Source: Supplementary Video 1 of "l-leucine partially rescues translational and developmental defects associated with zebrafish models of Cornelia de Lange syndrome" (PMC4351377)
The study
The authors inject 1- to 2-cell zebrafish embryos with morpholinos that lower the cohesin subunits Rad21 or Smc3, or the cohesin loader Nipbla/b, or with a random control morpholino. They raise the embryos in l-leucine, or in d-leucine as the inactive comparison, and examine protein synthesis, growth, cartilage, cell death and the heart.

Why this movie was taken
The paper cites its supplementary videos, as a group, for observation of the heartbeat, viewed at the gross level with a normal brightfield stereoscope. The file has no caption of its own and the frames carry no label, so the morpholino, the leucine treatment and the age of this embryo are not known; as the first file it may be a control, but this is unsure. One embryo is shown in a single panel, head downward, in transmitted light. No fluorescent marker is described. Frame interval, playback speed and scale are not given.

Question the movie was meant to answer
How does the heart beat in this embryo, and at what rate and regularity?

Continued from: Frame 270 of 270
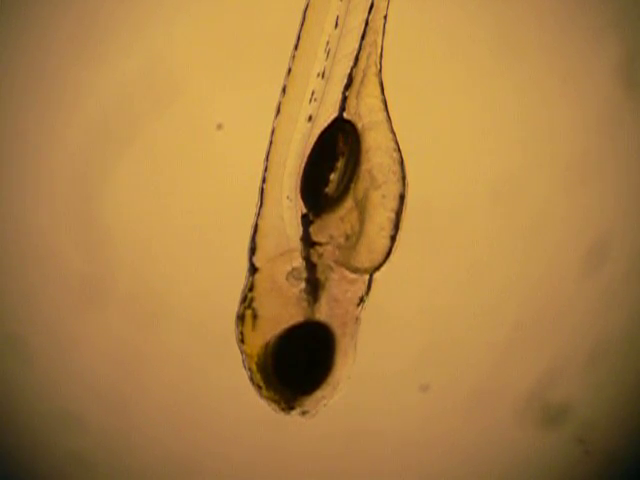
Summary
The larval heart lies between the yolk front and jaw. Pacemaker cells at the venous inflow trigger the atrium, conduction slows at the atrioventricular canal, and the ventricle then sends blood toward the gill arches. Cohesin and Nipbl regulate genes used in building this heart, and the study asks whether l-leucine helps when they are lowered.

From frame 1 to 270 (about 9 to 11 seconds if played at 30 to 25 frames a second), the larva rests without swimming or opening its jaw while its heart beats 23 times. Haemoglobin in the blood makes each beat visible. Tint builds slowly in the atrium against the yolk front, crosses in one or two frames to the ventricle against the ventral body wall, and about three frames later reaches the tissue toward the jaw, probably the bulbus arteriosus and ventral aorta. The cycle repeats with little change. The body form also holds: pigmented eye, straight trunk, apparently gas-filled swim bladder, remaining yolk and no obvious pericardial swelling. This suggests roughly 4 to 5 days of development.

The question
The movie answers the question on rhythm, and on rate apart from the unknown playback speed. The ventricle fills every 11.7 frames on average (for example at frames 5, 17, 29 and 41, and at 228, 239, 251 and 263). The 22 intervals range only from 11.3 to 12.0 frames, so there is no missed or extra beat and any irregularity is below what the frame spacing can resolve. Each atrial emptying leads to one ventricular filling, so conduction is one to one. The rate would be about 154 beats a minute at 30 frames a second, or 128 at 25; 120 to 180 is quoted for zebrafish (PMC8533103), though about 4 beats a second has been reported in larvae at 28 degrees (PMC8771564), so temperature and anaesthesia matter. Output and ejection fraction are not measured, because the chamber walls are indistinct, and the treatment cannot be inferred.

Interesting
First, averaged over all beats, the atrium loses blood first at its dorsal, inflow end while tint still deepens near the ventricle, then a small spot appears at the atrioventricular canal (seen singly at frames 51 to 52 and 169). The contraction therefore probably sweeps from the inflow toward the canal, as an inflow pacemaker predicts. Confidence is moderate at this resolution. High-speed imaging of a heart calcium reporter would test it.

Second, the swim bladder appears inflated while substantial yolk remains (frames 1 to 270). Larvae fill it by swimming up to take in air at the surface (PMC10281257), so motor function was probably adequate earlier, while yolk use may lag. I am fairly sure of the anatomy, but not of a lag. Age-matched yolk area, neutral-lipid staining and growth measurements would test it.

Third, the snout looks blunt, and the lower jaw does not clearly project beyond the eye. This could mean delayed Meckel's cartilage growth, a younger age or merely the viewing angle. Confidence is low. Ventral and lateral Alcian blue views of siblings would distinguish these.

Fourth, another file of this paper shows a larva with a ballooned pericardium and a large yolk, unlike this one. Its treatment is also unlabelled, so the contrast shows that marked oedema occurs in this material but not its cause. Confidence is high for the anatomy. Labelled siblings scored for oedema and filmed at one known frame rate would link heart rhythm to treatment.

